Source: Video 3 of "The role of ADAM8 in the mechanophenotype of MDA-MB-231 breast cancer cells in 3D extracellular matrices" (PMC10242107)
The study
The authors place human MDA-MB-231 breast cancer cells, either scrambled-shRNA control or with the metalloproteinase ADAM8 knocked down, in dense 3D collagen gels (3.0 g/l), some with inhibitors or added matrix proteins. They measure invasion and how far cells displace the fibres around them.

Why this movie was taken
It is an example of the live recordings used for fibre displacement analysis. A single panel shows a cell and its surroundings by confocal laser scanning microscopy at 37°C. Red is the membrane dye Vybrant DiD, which marks the cell body; grey is transmitted light, which shows the unlabelled matrix. The recordings are 3D over time; how this 2D view was made is not stated. Scale bar 20 µm; 25 frames, interval not given. The caption is missing, so it is unsure whether this cell is control or knockdown, and whether the gel was supplemented or treated.

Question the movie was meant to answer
What do the cell and the surrounding matrix fibres do over time, and does any fibre movement depend on distance from the cell?

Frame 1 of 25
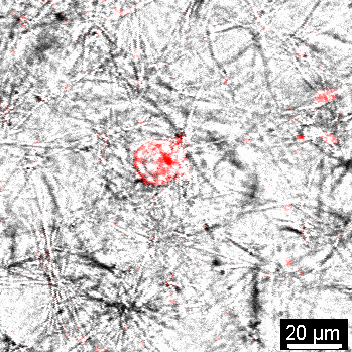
A single MDA-MB-231 breast cancer cell sits inside a dense collagen I network, and the two are mechanically coupled. In 3D collagen these cells generally grip fibres through integrins, and actomyosin contraction passes tension through those adhesions into the network. Surface proteases such as MT1-MMP can trim fibres that block the way. ADAM8 is a membrane-anchored metalloproteinase that sheds surface proteins and has been linked to integrin β1 signalling, so losing it could alter grip, contractility or matrix remodelling. Fibre displacement reads out that force: a pulling cell should move nearby fibres most, with the effect fading with distance, whereas drift would shift everything together.

At the start the cell is rounded and compact, about 18 µm across, with no long invasive protrusion in this plane. DiD outlines its surface and also fills internal patches, including one intense spot that is probably endocytosed membrane. One short, blunt protrusion meets the end of a fibre strand running away from the cell, a plausible adhesion site, though a single frame cannot show whether it is under tension. The surrounding fibres run in many directions, with bundles and a star-shaped cluster farther off, and are not obviously aligned toward the cell. Scattered DiD-positive specks may be vesicles, cell fragments or dye aggregates.

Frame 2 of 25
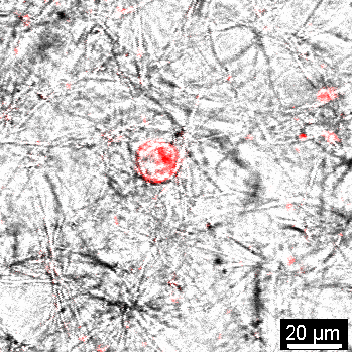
The cell appears to have pulled in its short protrusion and rounded up. The blunt DiD-positive extension that met the fibre strand is almost gone, the hazy membrane on that flank has given way to a crisp rim, and the body is now nearly circular, about 16 µm across. Actomyosin cortical tension with loss of a weak adhesion would probably produce this. However, the protrusion may simply have left the plane, since some fibres near the cell also look sharper or fainter. Faint DiD just outside the rim could be thin membrane still attached there, or out-of-focus signal.

The matrix gives no clear sign of a pull or recoil. Distant fibres and DiD-positive specks shift together by roughly 1 µm, and the cell moves broadly with them, which indicates drift. The dense fibre node at the former contact stays close to that common motion, so the contact probably carried little tension or released without measurable relaxation. The intense internal DiD patch is broader, consistent with rearranged endosomes or a different optical section.

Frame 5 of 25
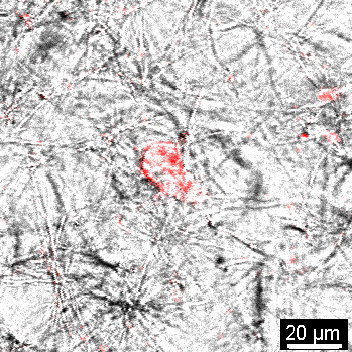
The cell has broken its rounded symmetry and pushes a new, broad protrusion into the matrix, on a side roughly at right angles to the fibre node it touched earlier. Membrane starts as a small bud at the rim, fills out quickly into a blunt lobe, and then widens at its base until the cell is pear-shaped and nearly 30 µm long. Actin polymerization, or pressure from cortical contraction, could drive this. Its breadth and the flow of the body into it suggest a lobe or bleb more than a thin invadopodium. Intense DiD patches now extend along the flank toward the lobe, consistent with endosomes moving in with the cytoplasm. The rear shifts only slightly, so this is mostly extension, not migration.

Membrane briefly reappears at the node, so my earlier reading of a lost contact was too firm. The matrix behind the cell is already being pulled: beyond the shared drift, fibres 10–20 µm from the rear move about 0.6 µm toward the cell, fibres 25–40 µm away about 0.2 µm, and the far corners of the field about 0.1 µm or less. That fading with distance fits contraction passed into the network through adhesions while the front protrudes.

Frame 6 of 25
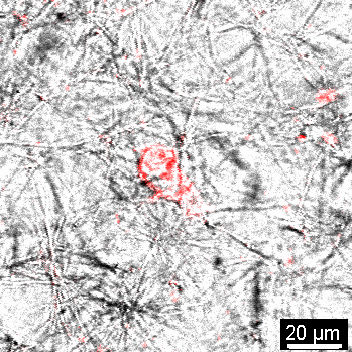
The cell is extending its new protrusion toward nearby fibres, and the lobe is becoming a tapered arm. After allowing for shared drift, its tip advances about 5 µm while the cell's rear edge follows by less than 1 µm, so elongation still outpaces body movement. The weakly DiD-stained arm now narrows beyond a broad base and ends beside a horizontal fibre and a dense fibre knot. That shape makes my earlier bleb-like reading less likely and fits an actin-driven protrusion guided by fibres, although actin is not labelled. The strongest DiD patches stay in the body and at the arm's base, so internal membranes have not filled the tip.

The matrix creeps inward from both ends: fibres up to about 40 µm behind the cell and those ahead of the arm each move roughly 0.2 µm toward it in this single step, about twice the residual motion in the far corners. The knot shifts nearly 1 µm toward the tip, which could be early local pulling through new integrin adhesions. The horizontal fibre also sharpens, so a focus change may contribute near the tip.

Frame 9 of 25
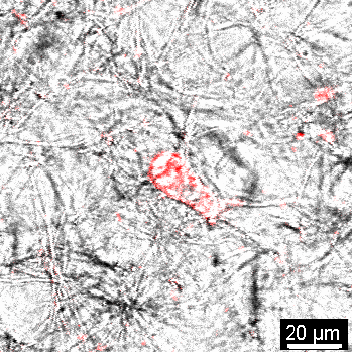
The cell now moves its body into the arm, shifting from mainly elongation to early translocation, and it hauls the surrounding collagen inward as it does so. The arm first widens and fills with DiD-stained membrane. The rear then follows, advancing about 5 µm after drift correction, so the cell becomes a smooth wedge rather than a round body with a thin arm. Rear actomyosin contraction against front adhesions would probably do this, though neither is labelled. Internal DiD patches now reach well into the arm, as if organelles move with the cytoplasm.

By the end the front forks: a blunt tip covers the fibre knot, and a thin branch extends about 10 µm along the horizontal fibre, strengthening the case for contact guidance. Fibres 10–20 µm behind the cell move about 0.75 µm toward it and those 25–40 µm behind about 0.5 µm, while fibres ahead of the branch move about 0.7 µm the opposite way, also toward the cell. This two-ended inward pull points to grip at the front and the rear. The knot is displaced forward by 1 µm or so and its fibre drops out of the focal plane along its length while distant matrix stays in focus, so the tip is probably pushing or bending it locally.

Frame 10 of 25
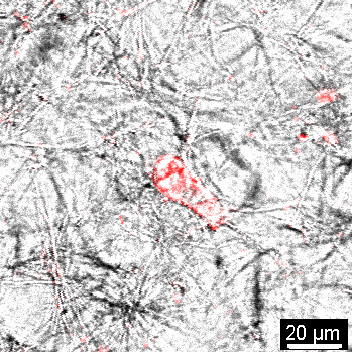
The cell retracts the thin branch it sent along the horizontal fibre, while its blunt tip keeps its hold at the fibre knot. About 10 µm of DiD-stained branch shrinks to a few specks, and the front is now one rounded lobe. DiD strengthens at the tip, so the cell may be choosing one of two competing protrusions, as mesenchymal cells often do in 3D collagen. A thin process leaving the focal plane would look similar. The rear and body mostly follow the shared drift of about 1 µm, so translocation has paused.

The horizontal fibre shifts sideways toward the tip, by roughly 1–1.5 µm beyond drift close to the cell and less farther out. This gradient fits local pulling through adhesions as the branch retracts, though focus could contribute. The earlier contact node and distant fibres follow drift, and the knot's remaining shift is too small to support further pushing. A faint transverse DiD arc behind the front lobe may be internal membrane or a fold.

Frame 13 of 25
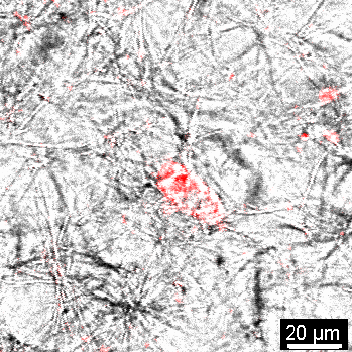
The cell resumes translocation, drawing its rear and body into the front. After drift correction the rear edge advances about 2–3 µm while the tip barely moves beyond the fibre knot, which ends the earlier pause. The narrow neck disappears as the front widens, and the wedge becomes a thick rod. The brightest internal DiD patch also moves a few micrometres forward, as if endosomes travel with the cytoplasm. Rear actomyosin contraction against a held front would probably produce this.

The front is less settled than its earlier hold on the knot suggested: membrane first spreads across the knot, then thins there, leaving only scattered DiD at the tip. The cell may be weakening that contact. The hazy membrane newly seen along one flank could be a lateral ruffle, but the blurred rim makes a focus change equally possible.

The matrix no longer contracts. Fibres ahead of the cell slip back by about 0.35 µm, roughly a third of their earlier inward shift, mostly in the first step after the thin branch was lost, as expected if that branch had held them under tension. Fibres behind the cell stay where they were pulled even as the rear edge moves away from them. They are therefore either still held by adhesions this view does not show, or remodelled in a way that does not spring back, as MDA-MB-231 cells can do to collagen at this density (PMC6472805).

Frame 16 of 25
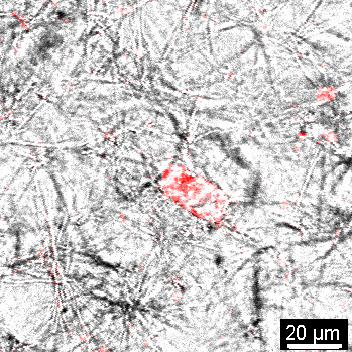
The cell pulls on its surroundings again while it shortens and broadens. Its rear edge advances roughly 2 µm after drift correction, but the front gains little forward ground. Instead, the front spreads from a taper into a blunt end between the horizontal fibre and the fibre running out from the knot.

The horizontal fibre stays joined to the front's upper corner and swings sideways with it, back to about where it lay before the thin branch was withdrawn. Its near end moves about 3–4 µm, mostly in one step in the middle of the interval, and a DiD-positive speck on it about 20 µm away moves nearly 2 µm, partly sideways and partly toward the cell. The fibre's contrast also flips in that step, so it probably crosses the focal plane and the near-end value is an upper estimate. Fibres ahead of the cell move about 0.6 µm toward it, more than reversing their recent relaxation, and fibres behind about 0.2 µm; the far corners move less. The inward motion and the straighter fibre suggest renewed actomyosin tension through adhesions, although the widening front could also be carrying the fibre sideways.

The knot shifts by about 1 µm or less, and DiD now dots the fibre beyond it, so a thin process or membrane remnants persist there; that contact is not simply being lost.

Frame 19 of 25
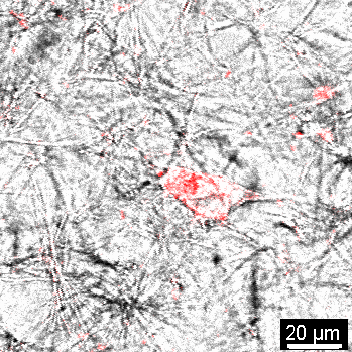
The cell switches its leading edge back to the horizontal fibre, along which it had earlier withdrawn a branch, and its body follows in the same interval. Faint membrane appears at the front's upper corner, then grows quickly into a tapered protrusion reaching roughly 10 µm beyond the former edge after drift correction. The rear edge advances about 3–4 µm and the brightest internal DiD patch about as far, so elongation, probably actin-driven and guided by the fibre, is coupled to translocation. DiD dots on the knot's fibre fade as the new arm starts, which weakens my last reading that this contact persisted and shows that the earlier choice of front was reversible.

The fibre now appears bent along the arm's concave underside. Its near end is displaced by about 3 µm, while the speck farther along moves only about 1 µm toward the cell. That fits local deformation by pulling, by the growing arm pushing the fibre aside, or both, but the dark curve may partly be the cell edge. The wider network keeps tightening: fibres ahead of the arm move about 0.65 µm and fibres behind about 0.3 µm, each toward the cell. Nearby blurred fibres sharpen, so focus may contribute locally. A bright DiD spot at the rear corner may be a retraction remnant.

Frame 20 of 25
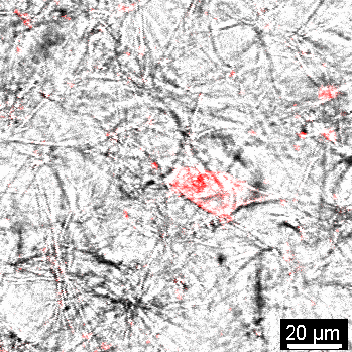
The cell is building out its new arm along the horizontal fibre while its rear keeps following. After correction for about 1.5 µm of shared drift, the arm's tip gains a few micrometres, and its weakly stained centre is now framed by two thin DiD-positive edges that converge on the fibre. That shape suggests a thin sheet stretched between two anchored margins, though an optical section through a tapered arm would look similar.

The rear edge advances about 1 µm and the brightest internal DiD patch about as much, so the contents are probably still flowing toward the arm. The DiD spot at the rear corner is gone, and one now lies several micrometres behind. It may be a shed remnant or material on a retraction fibre, but it could also be a different speck.

The fibre beneath the arm stays bent, yet it adds little displacement; fibres ahead of the arm move inward by only about 0.2 µm, and those behind hardly at all. Further growth therefore needed no clear extra deformation. Sharper internal arcs may reflect focus.

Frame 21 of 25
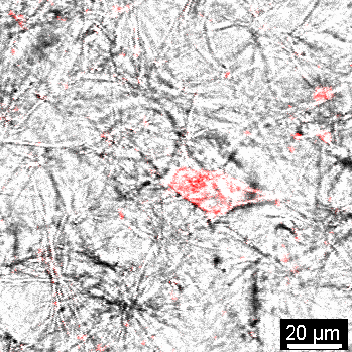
The cell gives up more of its front corner at the fibre knot while keeping the arm along the horizontal fibre, and the collagen at that corner springs back. After correction for about 1.7 µm of shared drift, the DiD-stained corner that reached toward the knot's fibre withdraws roughly 3 µm, leaving a smoother margin that runs straight into the arm. The arm gains perhaps 1 µm, and the rear and brightest internal DiD patch each advance about 1 µm or less. Weakening adhesion plus actomyosin contraction would probably produce this and help concentrate the front in one arm.

The knot itself shifts by less than about 1 µm, but its fibre reappears sharp and straight in this single step, and an arched neighbouring fibre that had risen into view since the front took hold of the knot disappears. Out to about 20 µm beyond the corner, the network returns to nearly the pattern it had before the tip gripped the knot, while distant matrix keeps its focus and only drifts. That is most simply an elastic recoil, largely out of the plane, after the corner let go, so this contact had been holding the fibre out of place.

The bent fibre under the arm stays under it. The DiD spot behind the rear has vanished, leaving my suggestion of shed material unsupported.

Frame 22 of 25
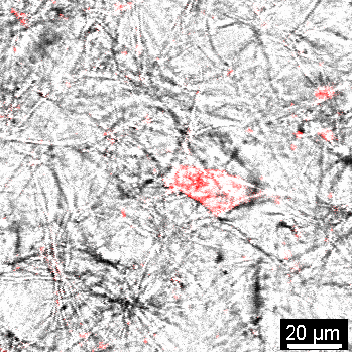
The cell pauses its translocation and tightens between its anchored corners. After correcting for about 1 µm of shared drift, the brightest internal DiD patch barely moves, while faint membrane at the rear extends about 2 µm back toward the matrix it had left. The rear's recent slow advance is therefore not sustained; a weak rear adhesion could be re-forming, although staining this faint may be membrane entering the plane.

At the front, the arm loses its DiD-stained lower margin near the tip and no longer visibly joins the speck on the horizontal fibre, consistent with partial retraction or the thin tip leaving focus. The corner facing the knot sharpens from rounded to pointed, directly in line with the knot's fibre. That suggests the contact has not been wholly abandoned and that the corner is under tension.

The matrix supports a brief pull: fibres ahead of the arm move about 0.35 µm and fibres behind about 0.2 µm, both toward the cell, and the speck on the horizontal fibre moves inward by about 0.7 µm. These steps are small but exceed those of the frames around them. The knot appears to jump about 2.5–3 µm along with the pointed corner, but its outline is poorly matched, so it may partly have left the plane; its fibre shifts by less than 1 µm.

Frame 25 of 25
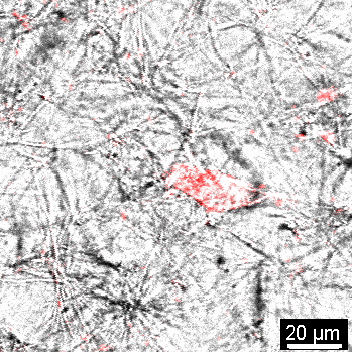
The cell draws in its front corner facing the knot, and the knot's fibre settles back rather than following the corner. The pointed corner becomes a blunt curve set off from the knot. The knot first returns about 2.5 µm, undoing its jump of the previous step, and then creeps roughly 2 µm further, parallel to the cell's flank and toward the rear, not inward. The fibre beyond it shifts by no more than about 0.5 µm. By the end the knot lies within about 1 µm of where it sat before the tip first covered it, which fits elastic return after release better than a pull. Sparse DiD between the corner and the knot suggests a thin tether or membrane remnant, and focus change could exaggerate the early part of the movement.

The wider matrix holds its deformation: fibres behind and ahead of the cell stay displaced toward it and change by 0.2 µm or less. The cell therefore neither tightens further nor lets go. The internal DiD patches mostly follow drift, so the pause continues, while the faint membrane at the rear persists and spreads back by a few micrometres. DiD strengthens at the speck beyond the arm, making full retraction of the arm less likely. The movie ends with the cell elongated between two pulled regions of matrix; whether ADAM8 was depleted cannot be inferred.

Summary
The cell invades by coupling protrusion, adhesion and contraction to the collagen network; integrins, actin and proteases are inferred from other work, since only DiD membrane is labelled. The frame interval is unknown, so times are frame numbers. The cell starts round (frames 1–2), then breaks symmetry to one side of its first fibre contact (frame 5) and tapers into an arm toward a fibre knot (frame 6). Its body follows (frame 9), the front forks, and one branch retracts along a horizontal fibre (frame 10). Further rear advance makes a thick rod (frame 13) that shortens and swings the horizontal fibre sideways (frame 16). A second arm then grows along that same fibre while the rear advances again (frames 16–20), and the corner at the knot lets go (frame 21), briefly sharpens (frame 22) and withdraws. By frame 21 the rear has advanced roughly 15–17 µm; faint membrane then spreads back from it. The final cell is about 35–39 µm long. Extension followed by body transfer suggests mesenchymal-like, fibre-guided migration, with collagen drawn in from both ends.

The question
Yes: fibre movement depends on distance and on direction. After removal of shared drift, fibres 10–20 µm behind the cell's starting position end about 2.6 µm closer to it, those 25–40 µm behind about 1.8 µm, and the outermost about 1 µm. Fibres 10–20 µm ahead of the final arm move about 2.4 µm the opposite way, also toward the cell, and about 1.5 µm at the field edge. Fibres beside the cell move 1 µm or less and the far corners about 0.2–0.6 µm. The pull is therefore strongest along the cell's long axis, like that of a contractile dipole; polarised bladder cancer cells in 3D collagen give a comparable axial pattern (PMC9098560). It comes in two episodes: frames 2–9, with body transfer into the first arm, and frames 13–22, with the swing of the horizontal fibre and the second arm. Between them the fibres ahead slip back by nearly 0.5 µm; after frame 22 the deformation is held. The same measurement finds much less coherent matrix motion in the paper's other three recordings, but their conditions are not known here. A 2D view and local focus changes limit the numbers near the cell, and the effect of ADAM8 cannot be judged.

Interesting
1. The cell reuses a fibre it had abandoned: a branch retracts in frame 10 and a new arm follows the same fibre by frame 19. Fibre tension or leftover adhesion material could bias this choice. Moderately sure of the reuse, unsure of the cause. Test with labelled actin and paxillin, and laser-cut the fibre.

2. The matrix responds unequally. The network at the knot leaves its plane while the front holds it (frames 8–20) and snaps back in one frame when the corner lets go (frame 21), as an elastic material would. Fibres behind the cell, in contrast, stay displaced after the rear edge leaves them. This could mean plastic remodelling, which MDA-MB-231 cells cause in collagen of this density (PMC6472805), or adhesions outside this view. Fairly sure of the contrast, unsure of the cause. Test with 3D reflection imaging, then relax the cell with blebbistatin or cytochalasin D.

3. Matrix behind the cell is drawn in before the rear itself advances (frames 2–5), so contraction at the rear may begin with protrusion rather than after it. Low to moderate confidence from one cell. Test with many cells and a myosin reporter, blocking integrin β1 and comparing control with ADAM8 knockdown.

